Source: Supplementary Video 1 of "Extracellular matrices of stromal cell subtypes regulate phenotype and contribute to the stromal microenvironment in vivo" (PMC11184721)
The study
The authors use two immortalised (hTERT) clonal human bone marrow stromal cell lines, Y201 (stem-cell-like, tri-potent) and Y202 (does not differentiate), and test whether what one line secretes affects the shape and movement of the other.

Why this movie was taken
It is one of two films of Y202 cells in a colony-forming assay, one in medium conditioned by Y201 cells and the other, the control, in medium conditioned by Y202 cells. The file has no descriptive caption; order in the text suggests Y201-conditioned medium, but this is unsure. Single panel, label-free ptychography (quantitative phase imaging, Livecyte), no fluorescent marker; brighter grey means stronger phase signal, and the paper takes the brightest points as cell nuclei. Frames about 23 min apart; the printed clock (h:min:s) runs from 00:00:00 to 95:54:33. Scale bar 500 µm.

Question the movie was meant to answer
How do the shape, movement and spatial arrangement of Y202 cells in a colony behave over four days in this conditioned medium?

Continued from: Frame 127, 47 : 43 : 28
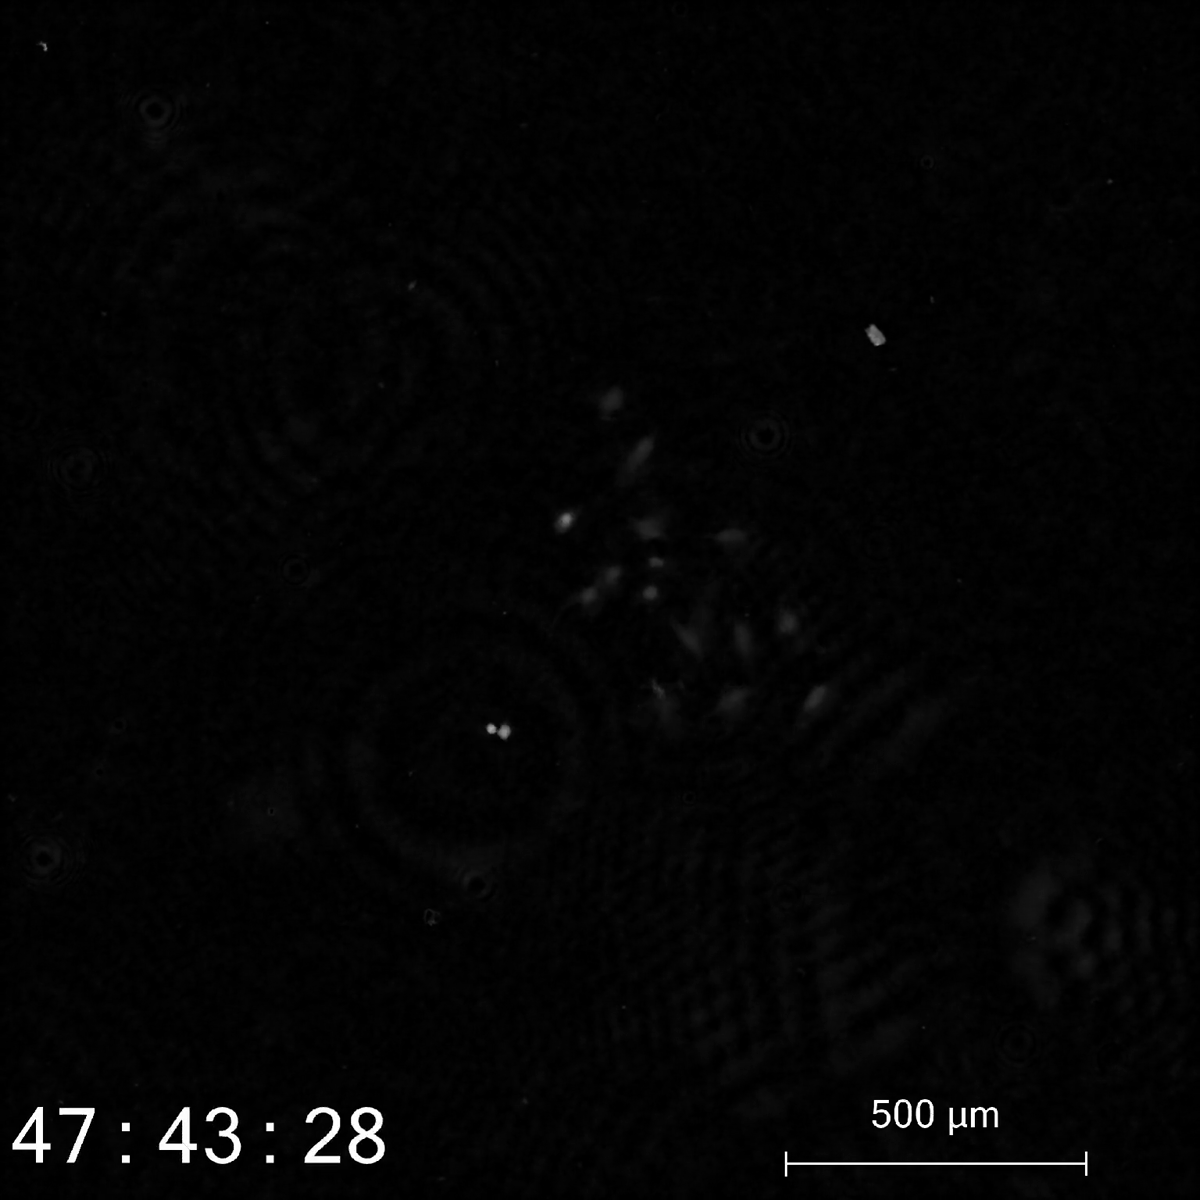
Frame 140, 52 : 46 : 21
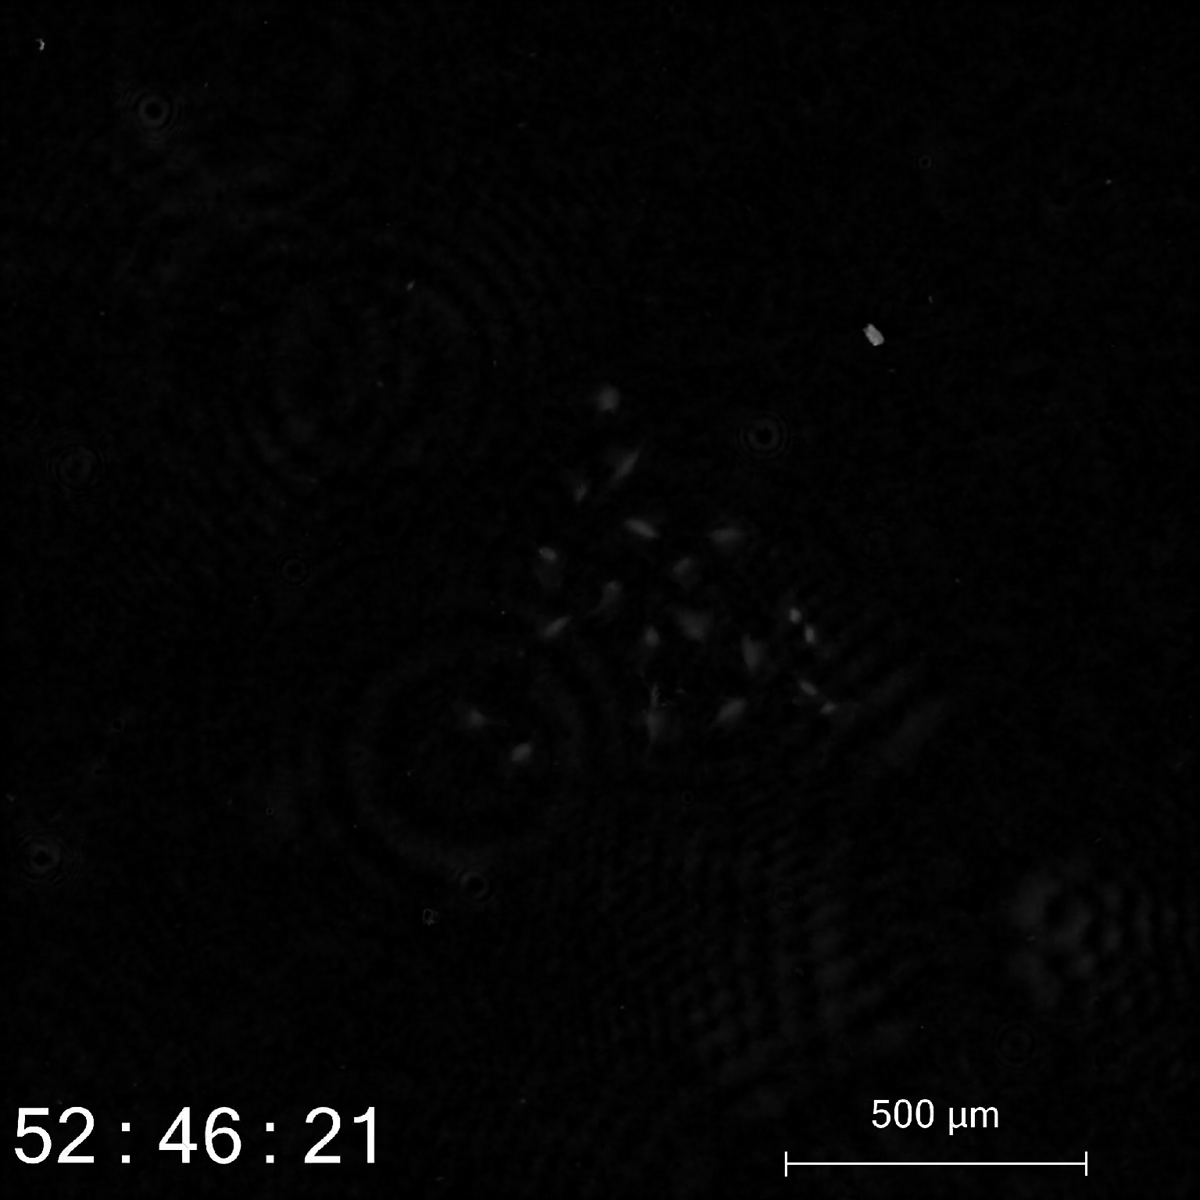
The colony is still working through its second round of division, growing from seventeen cells to twenty. The bright flank cell was indeed in mitosis: it is a tight pair by 48 h 11 min and a dumbbell joined by a thin strand at 49 h 06 min. On the opposite edge, two neighbours brighten by 50 h 56 min and are pairs by 51 h 51 min; they are sisters, born together in the first burst. Six of fourteen cells have now divided, and these six are three complete sister pairs with cycles of only about 17 to 20 hours. Synchrony is therefore partial across the colony but tight within families. Sister-correlated division times are also inferred in primary human marrow stromal colonies (PMC13473582).

The rounded edge cell weakens my long-axis rule, because its daughters lie roughly across its former length. Spindle rotation or retained adhesions could explain this.

New sisters again flatten and crawl apart. The solitary pair dims within half an hour and reaches about 95 µm separation, while the flank pair and both inner pairs reach roughly 110 to 130 µm. Dispersal therefore offsets rising cell number, keeping the colony open; contact repulsion remains only one possible cause.

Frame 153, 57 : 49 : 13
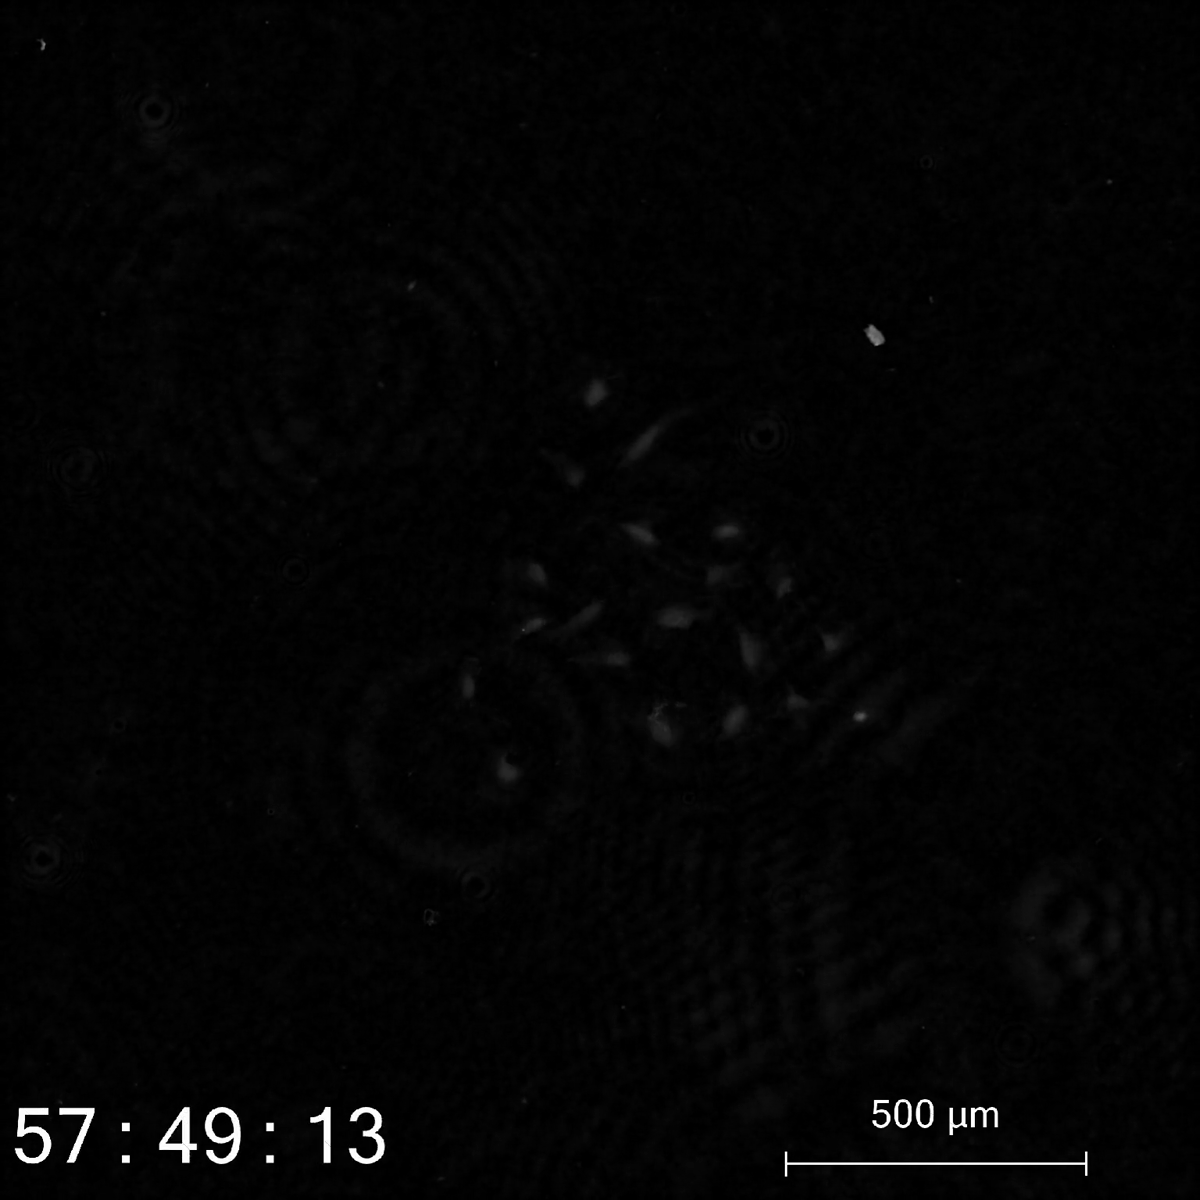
The colony is back in a lull between divisions: twenty cells are present at both ends, and none splits. The eight cells that did not join the second round are now roughly 24 to 28 hours old, while their dividing peers cycled in about 17 to 20 hours. They too are complete sister pairs, the daughters of four mothers, so the uneven cycle length runs in families, perhaps through inherited G1 regulators or size, rather than varying at random from cell to cell.

Most recent sisters continue to disperse. The two pairs at the edge opposite the solitary pair separate from about 40 to 120 µm and 50 to 110 µm, while the solitary sisters reach about 155 µm. One of these edge daughters stays small and bright from about 55 h onward. Mitosis so soon after birth is unlikely; delayed respreading, weak adhesion or early apoptosis could explain it.

Elsewhere cells polarize individually. One near the colony's far tip stretches to about 150 µm with a long process, probably by leading protrusion with slow rear release. Two inner-flank cells approach end to end, and these are sisters from the second round coming back together, which speaks against lasting repulsion between them. Orientations remain mixed, so crowding imposes no colony-wide alignment yet.

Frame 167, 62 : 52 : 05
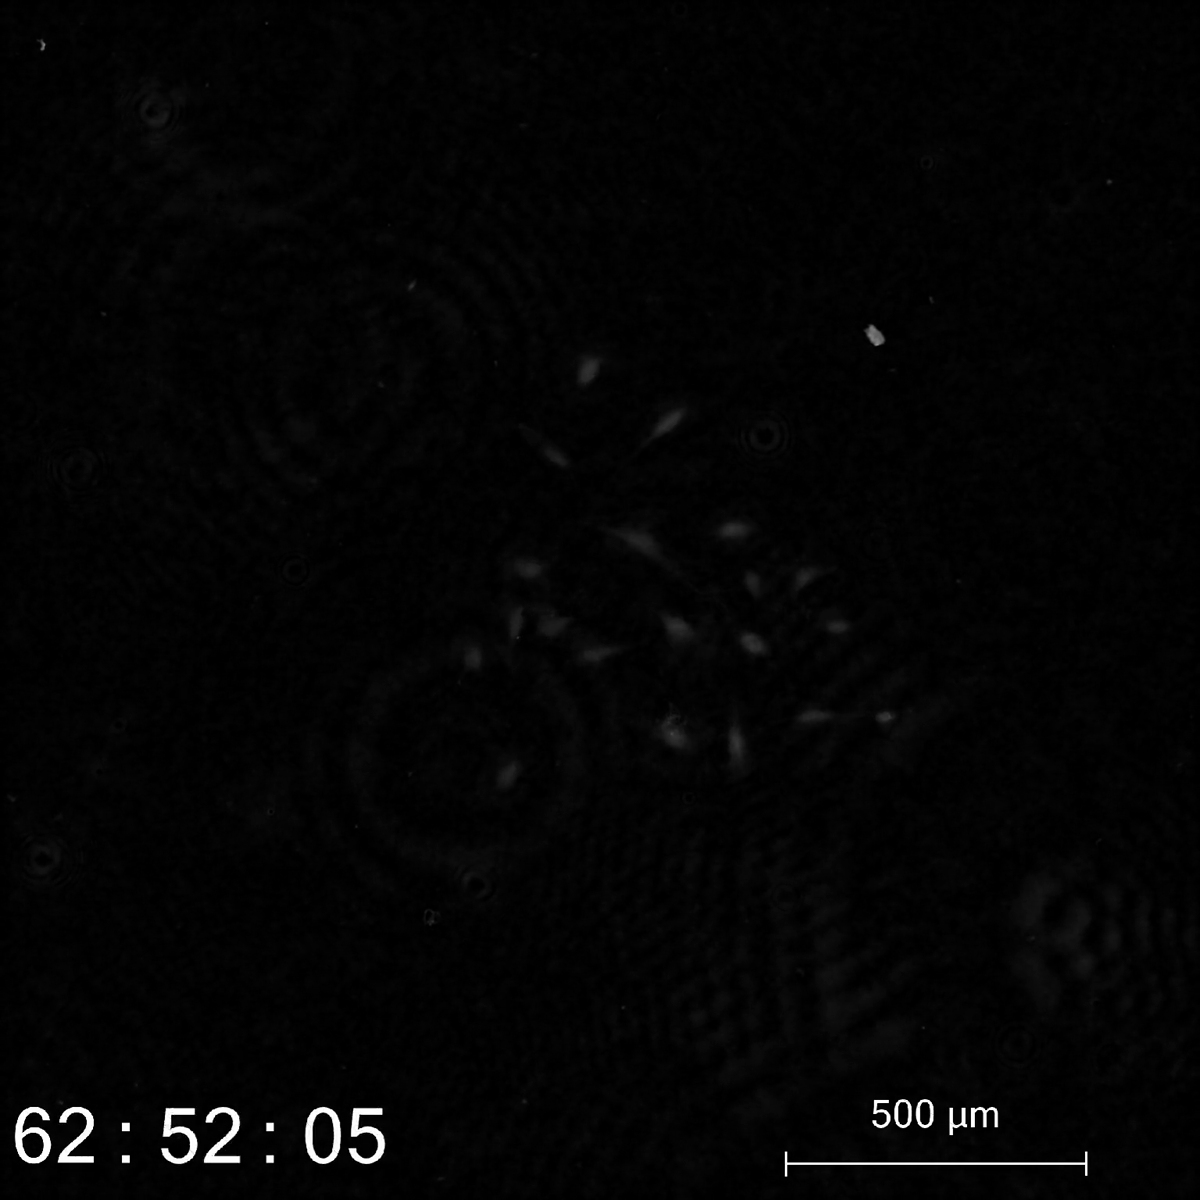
The colony remains between divisions, with the same twenty cells reshaping and crawling individually. The eight that skipped the second round are now about 29 to 33 hours old, strengthening the case for slow or arrested cycles. One of them, an inner cell, contracts into a bright oval over the last hours, possibly preparing for mitosis, though it has not divided.

The small bright edge daughter stretches and dims by about 59 h 40 min, making delayed respreading likelier than the apoptosis I considered; it later shortens again. Its sister extends a thin process toward it while both move outward by about 40 µm.

Near the far tip, the long cell's body advances about 50 µm along its leading process and trails a tail, supporting protrusion followed by nuclear and rear advance. The two inner-flank sisters meet by about 59 h 40 min, about 70 µm between centres; one turns crosswise, yet they stay adjacent for three hours and end nearer, at about 60 µm. Contact therefore does not always repel promptly, even between sisters that had crawled more than 110 µm apart.

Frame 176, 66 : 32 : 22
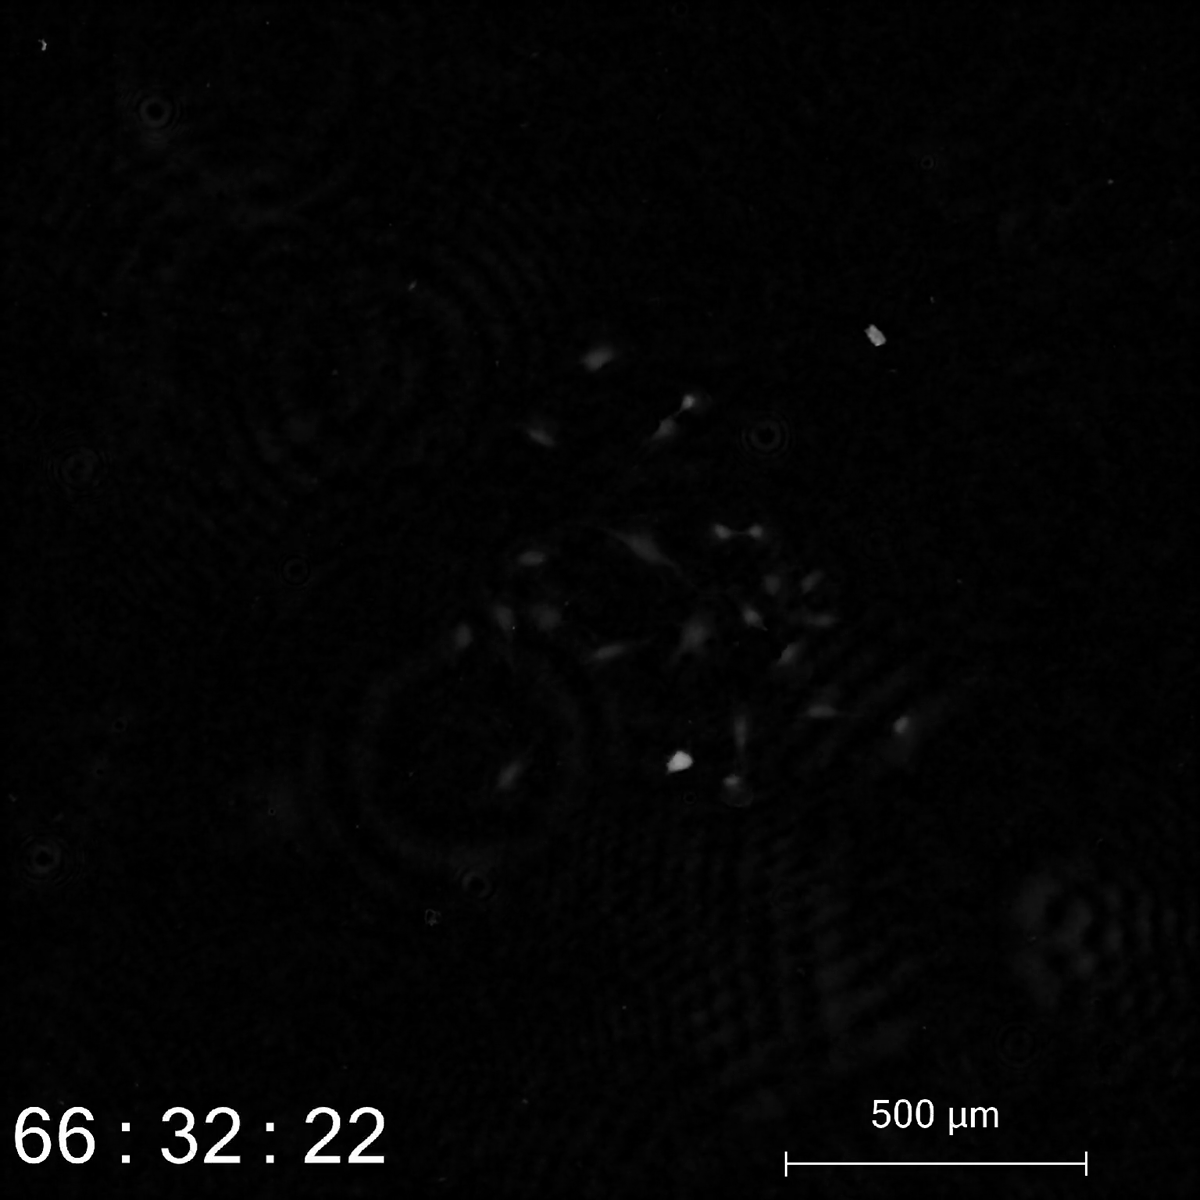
The colony enters a third round of division: four cells split within about two hours, between 63 h 47 min and 65 h 37 min, taking the count from twenty to twenty-four. The inner cell that contracted earlier was indeed preparing for mitosis; it is bright and compact at 64 h 42 min and splitting 28 minutes later. A fifth cell, the broad one carrying the granular clump, is flat at 66 h 05 min and compact and bright by 66 h 32 min, probably mitotic rounding, though it has not divided.

All five belong to the eight that skipped the second round. The four that have split took about 32 to 35 hours, nearly twice the cycle of their faster cousins, so these cells were slow rather than arrested. The first two to split are sisters, again only about an hour and a half apart.

All four splits follow the previous long axis. One cell near the far tip does so even after rounding almost completely, with a fine process remaining. Retained adhesions or retraction fibres could preserve this orientation, as in HeLa cells (PMC4910015), with the oblique and crosswise divisions seen earlier a minority.

The first two sister pairs are already about 85 to 95 µm apart, while the later pairs remain linked by thin strands at roughly 55 to 65 µm.

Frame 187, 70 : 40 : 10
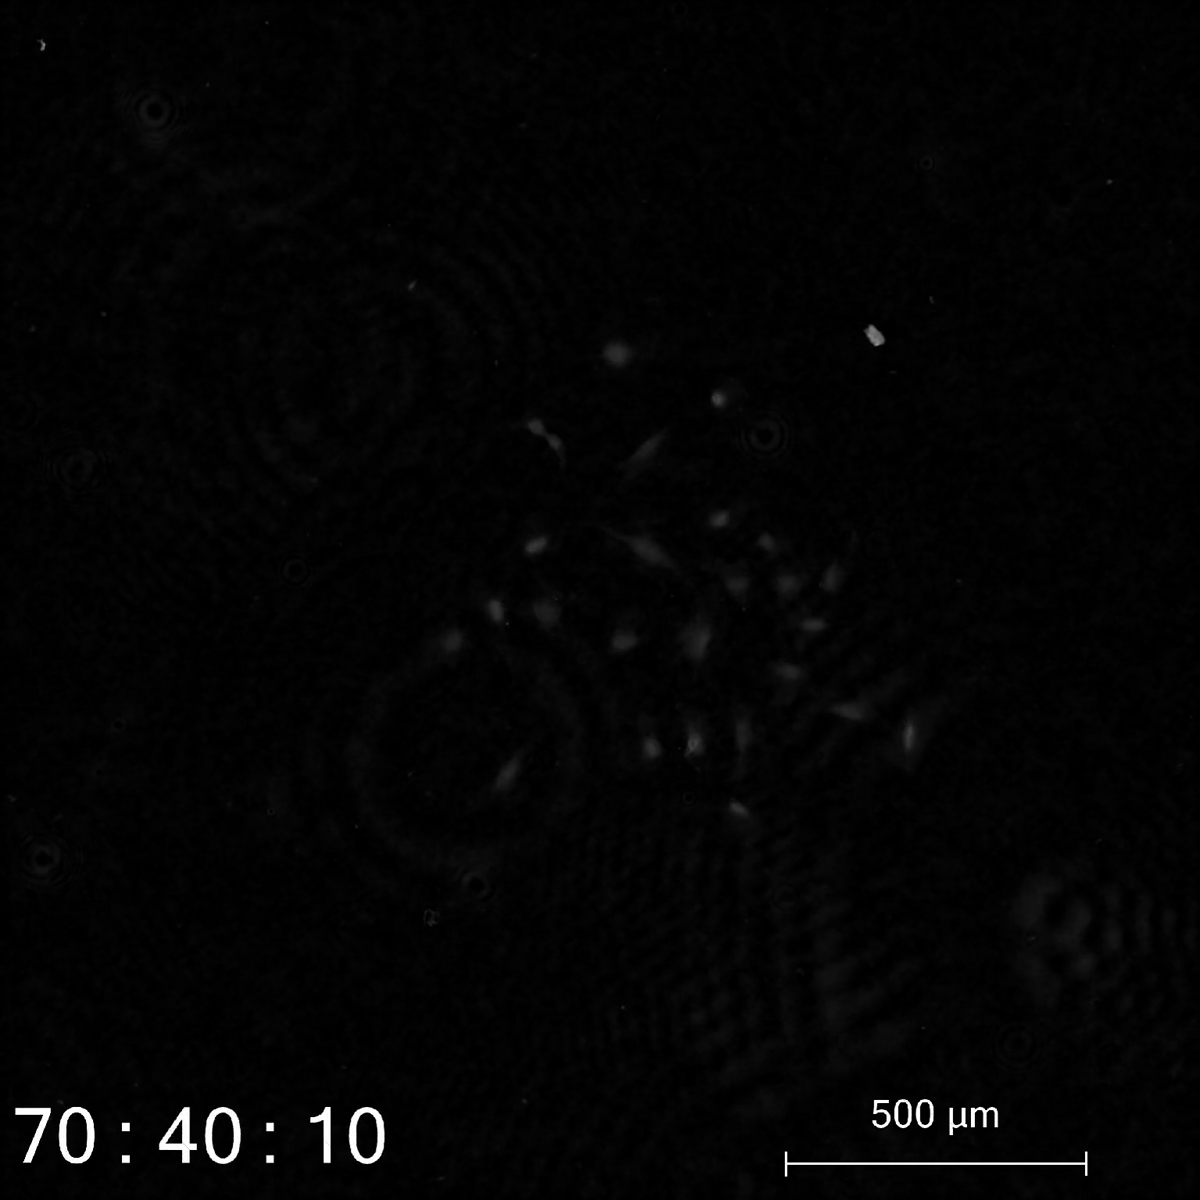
The colony's third round of division continues, with two more splits taking it from twenty-four cells to twenty-six. The bright, rounded cell was indeed mitotic: it is a two-lobed pair by 66 h 59 min, then within half an hour a broad, irregular patch as both daughters flatten against each other. They become clearly distinct by about 69 h and stand about 70 µm apart at the end, so they respread before letting go of each other. The granular clump their mother carried goes to only one of them, as at the division before. It behaves like a passive load rather than shared cell content.

A second cell, at the colony edge, stays flat until 69 h 17 min, is compact and bright 28 minutes later, and is a linked pair by 70 h 40 min. It is the first daughter of the second round to divide, after about 22 hours, so fast and slow families now divide in the same period. That pair lies along the former long axis, again fitting shape-guided division.

The two strand-linked pairs lose their visible connections within about two hours. One separates to about 85 µm and the other to about 140 µm, where one daughter lengthens into a spindle while its sister stays compact behind a faint fan, probably a lamellipodium. Despite more cells, the colony remains open, with no common alignment.

